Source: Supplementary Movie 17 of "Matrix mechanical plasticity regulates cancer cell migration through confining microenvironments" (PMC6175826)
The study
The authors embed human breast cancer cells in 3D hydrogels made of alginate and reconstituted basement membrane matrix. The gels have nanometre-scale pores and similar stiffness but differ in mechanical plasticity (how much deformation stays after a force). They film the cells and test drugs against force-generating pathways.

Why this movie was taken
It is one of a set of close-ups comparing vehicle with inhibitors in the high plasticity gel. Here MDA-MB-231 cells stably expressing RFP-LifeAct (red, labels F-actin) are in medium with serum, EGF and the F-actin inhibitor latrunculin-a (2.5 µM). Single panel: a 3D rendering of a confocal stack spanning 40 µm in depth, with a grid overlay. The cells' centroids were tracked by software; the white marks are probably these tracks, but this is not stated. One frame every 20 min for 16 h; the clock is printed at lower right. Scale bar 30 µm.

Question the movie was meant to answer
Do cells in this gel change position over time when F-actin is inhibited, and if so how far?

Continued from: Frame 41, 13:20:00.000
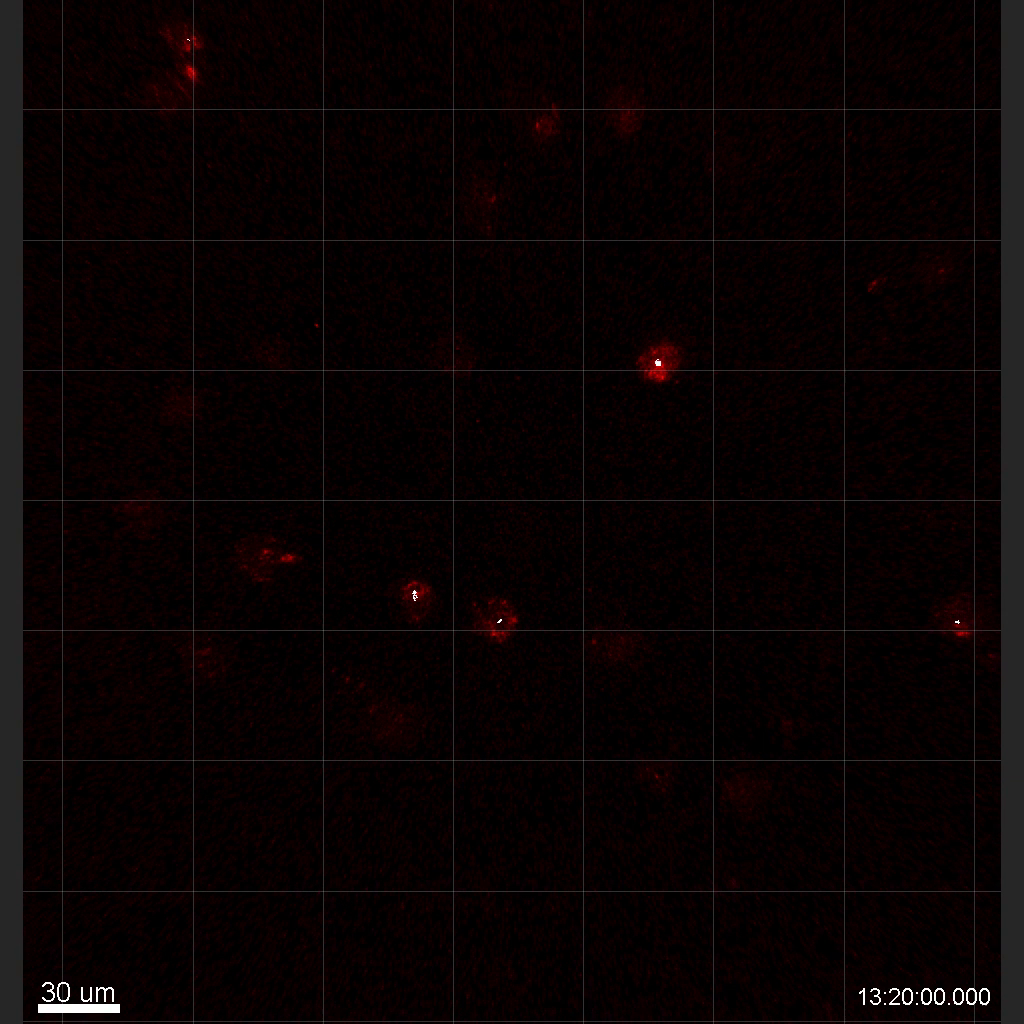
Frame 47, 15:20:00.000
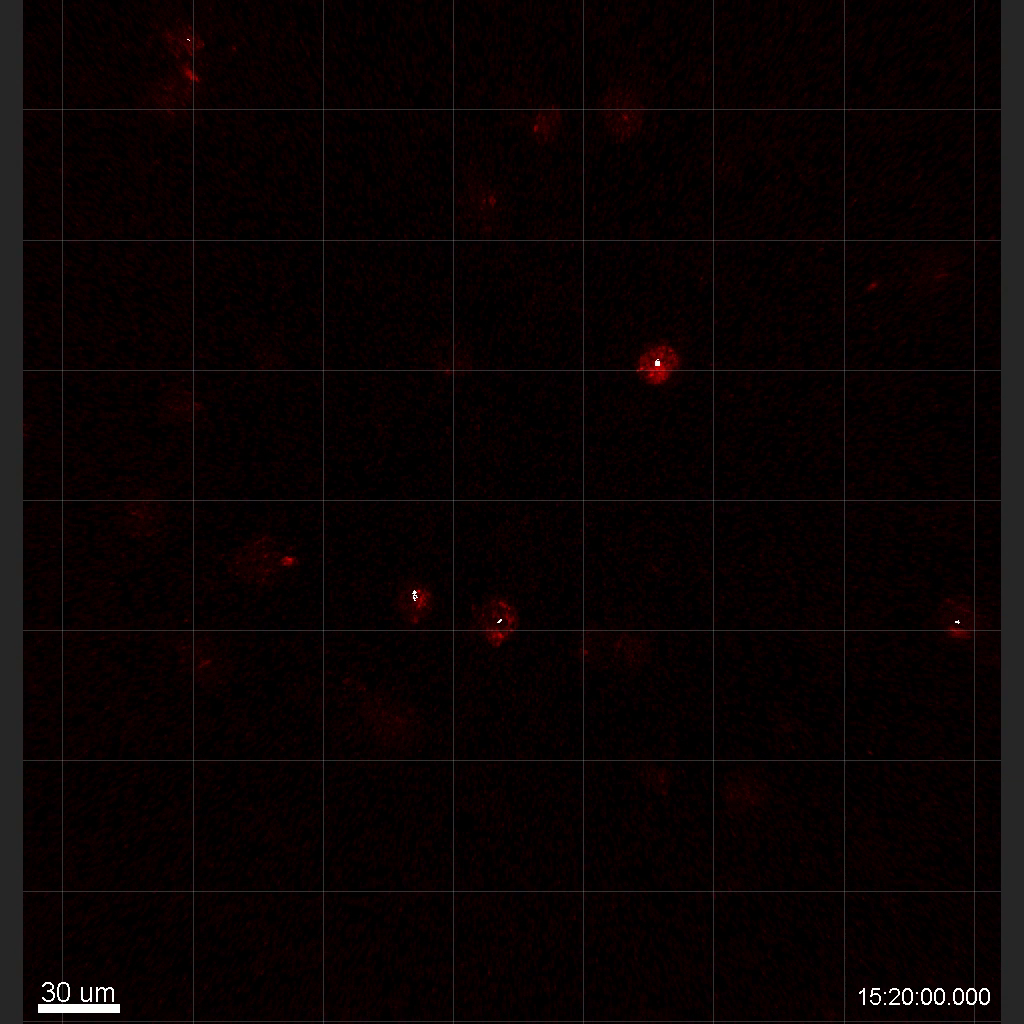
The cells are still trapped after more than fifteen hours, so the matrix's plasticity alone has not let them travel. The isolated cell and its ringed counterpart shift by less than about 1 µm. The smallest cell's LifeAct centre moves by 2–3 µm, but that follows actin redistributing within it: LifeAct gathers on one flank at 14:40 and disperses again by 15:20, without the body leaving its pocket. Only the isolated cell still carries a position mark, and its path stays within about 2–3 µm.

Actin stability still differs between structures. The dim cell's edge knob stays in place while the second focus that lined up with it fades, so that alignment was not the start of a protrusion. The nearby broken ring and the paired cells' focus also persist. The faint cell's row of puncta weakens into mostly diffuse signal, and the mobile speck, dim now, is back near its original place beside its cell.

The cells do not visibly fragment, but drug toxicity could contribute to their immobility; the movie has no viability marker to exclude it.

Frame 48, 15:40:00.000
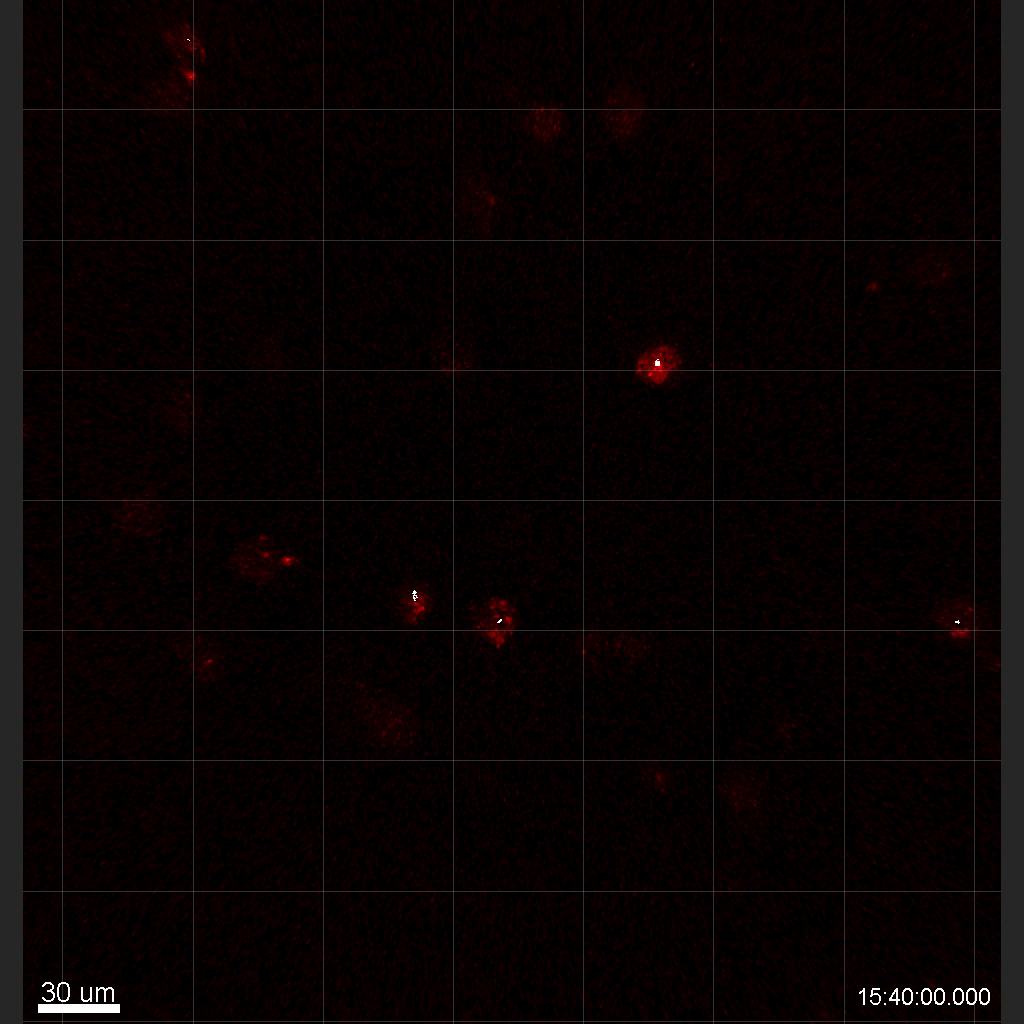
The cells end the movie where they began, and these last 20 minutes add no travel or lengthening. The best-resolved cells' LifeAct centres lie within about 3 µm of their starting points after nearly 16 hours, around a fifth of a cell diameter. In this plastic gel with latrunculin-a, the answer is therefore almost no displacement, probably because the cells cannot assemble the actin needed to push the matrix open. In the study's vehicle movie of the same gel, cells keep actin rims, extend protrusions and in one case travel nearly 50 µm, which supports crediting the drug; toxicity remains possible.

Residual actin still shifts locally. In the smallest cell LifeAct slides another micrometre or so along its flank, with the body in place. The dim cell shows small LifeAct foci on the inner side of its unmoved edge knob again, including one near where the second focus faded, so that fading was not secure evidence of lasting disassembly; aggregates may be re-forming or moving through the imaged depth. The paired cells' focus looks rounder but stays put, and the broken ring persists.

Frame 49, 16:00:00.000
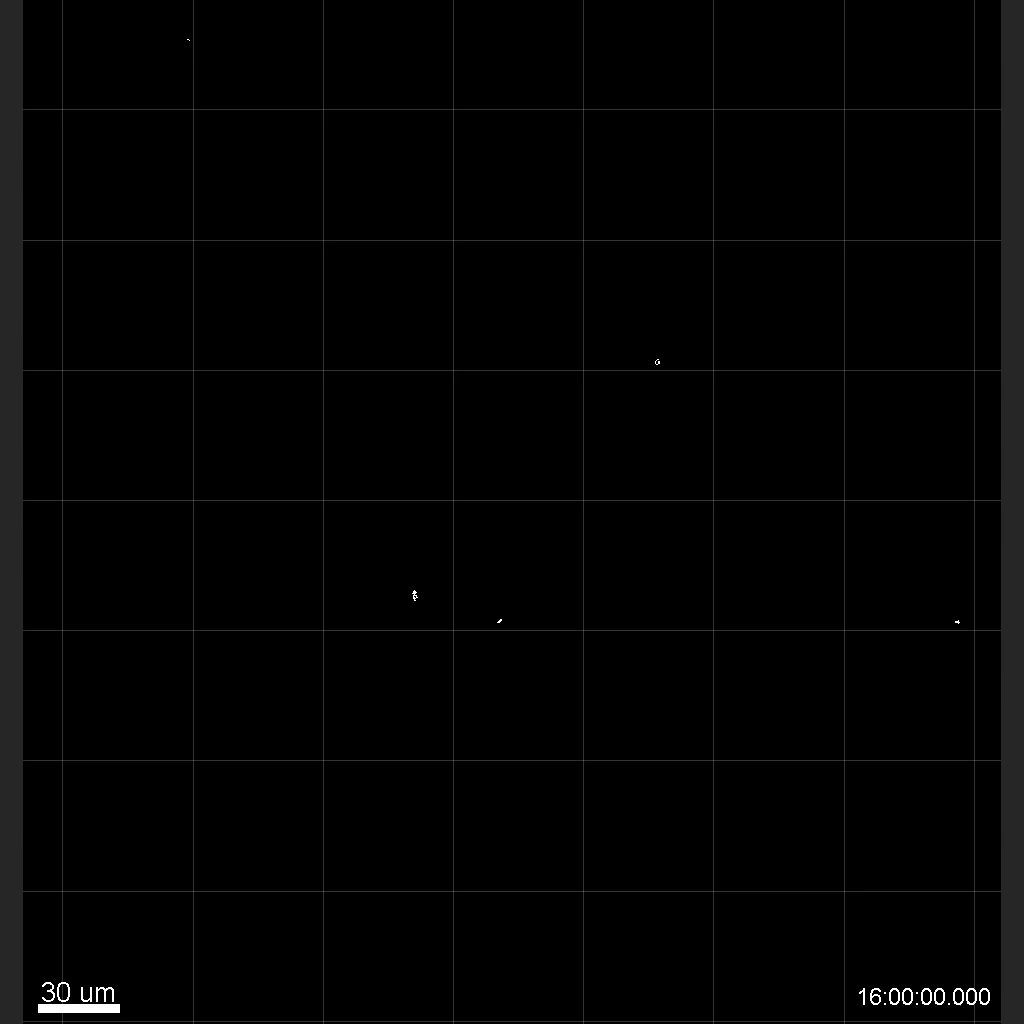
The cells cannot be followed in this last interval, so their actin state at 16 hours is unknown. LifeAct signal and the faint background disappear together from the whole field, which points to an empty final time point rather than sudden actin loss or cell death; the study's blebbistatin movie ends the same way. The 15:40 frame is therefore the last one that reports on the cells.

The white paths remain without the cells, which strengthens the reading that they are whole-movie tracks. The isolated cell's path, no longer covered by its position mark, is a tiny loop about 2 µm across, and it is the only one that runs to 15:40. The widest path spans about 4 µm but stopped following its cell after 9:20, and the other three ended between 2:20 and 11:00. These confined paths suggest that the cells jittered within their pockets, or that LifeAct redistribution shifted their measured centroids, rather than that they migrated persistently. Movement along the viewing depth could be underestimated. The best-supported answer remains almost no displacement, consistent with a need for actin assembly even in a plastic matrix.

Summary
Alginate resists mammalian proteases and the gel's pores are nanometres wide, so these breast cancer cells would probably have to push the matrix open to move. A plastic gel can keep such an opening, but the cell must supply the force, normally from actin polymerisation and myosin pulling on filaments. Latrunculin-a sequesters actin monomers. From 0:00 the cells are mostly compact, about 15 µm across, with LifeAct in clumps and short streaks rather than the continuous rim seen in the vehicle movie, so the drug had probably already acted. Through 15:40 no cell body lengthens, grows a new sustained protrusion or leaves its place. Residual actin still changes: the isolated cell's coarse clumps disperse around 3:00, the paired cells' streaks weaken between 3:00 and 7:20 with a brief return near 8:00, foci draw together in one cell at 7:20 and separate by 8:00, and the smallest marked cell gathers LifeAct on one flank near 13:00 and 14:40, then disperses it. By 15:20 LifeAct is dimmer in many cells. At 16:00 the fluorescence is absent from the whole field, so that time point reports nothing about the cells.

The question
The cells hardly change position when F-actin is inhibited. At 15:40 the LifeAct centres of the best-resolved cells lie within about 3 µm of where they began, part of which is LifeAct shifting inside the cell, and unmarked cells also stay put. The bare paths at 16:00 span at most about 4 µm. They are already complete at 0:00, so they are whole-movie tracks, but four of the five stop following their cells between 2:20 and 11:00; only the isolated cell is tracked to 15:40, within a loop about 2 µm across. In the vehicle movie of the same gel, cells keep actin rims, protrude and leave paths that typically span about 12 µm and in one case nearly 50 µm. That contrast supports crediting the drug for the lost movement in the plane of view. Toxicity is untested, and movement in depth is hard to judge.

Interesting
Some actin structures outlast the rest. The focus between the paired cells and one dim cell's edge knob persist from 0:00 to 15:40 while nearby streaks and foci fade. They could be slow-turnover filaments, a cell–cell contact or aggregates. I am confident they persist, unsure what they are; photobleaching recovery, phalloidin and junction staining would help.

LifeAct gathers and disperses without moving the cell, and can swing a tracked centroid by about 3 µm. In other cultured cells latrunculin-a leaves mobile actin nodes linked by myosin II (PMC5070803); aggregate drift or rotation in the pocket is also possible. One speck even jumps about 10 µm around a cell's flank within 20 minutes, at 3:20 to 3:40 and at 12:00, so it may be loose in a fluid pocket or on an unseen extension. Confidence in the cause is low. Adding blebbistatin, with nuclear and membrane markers and faster imaging, would separate these.

Cells differ in signal loss. The isolated cell keeps nearly all its LifeAct signal, while the paired and far-side cells fall to about a third and the field's cell signal falls by more than half. Cell signal rises instead in the vehicle and blebbistatin movies, so bleaching alone is an unlikely cause if they were imaged alike. Different drug sensitivity, declining health, falling reporter expression or depth could contribute. I am fairly sure of the difference. A viability dye, an expression reference and drug washout would test it.

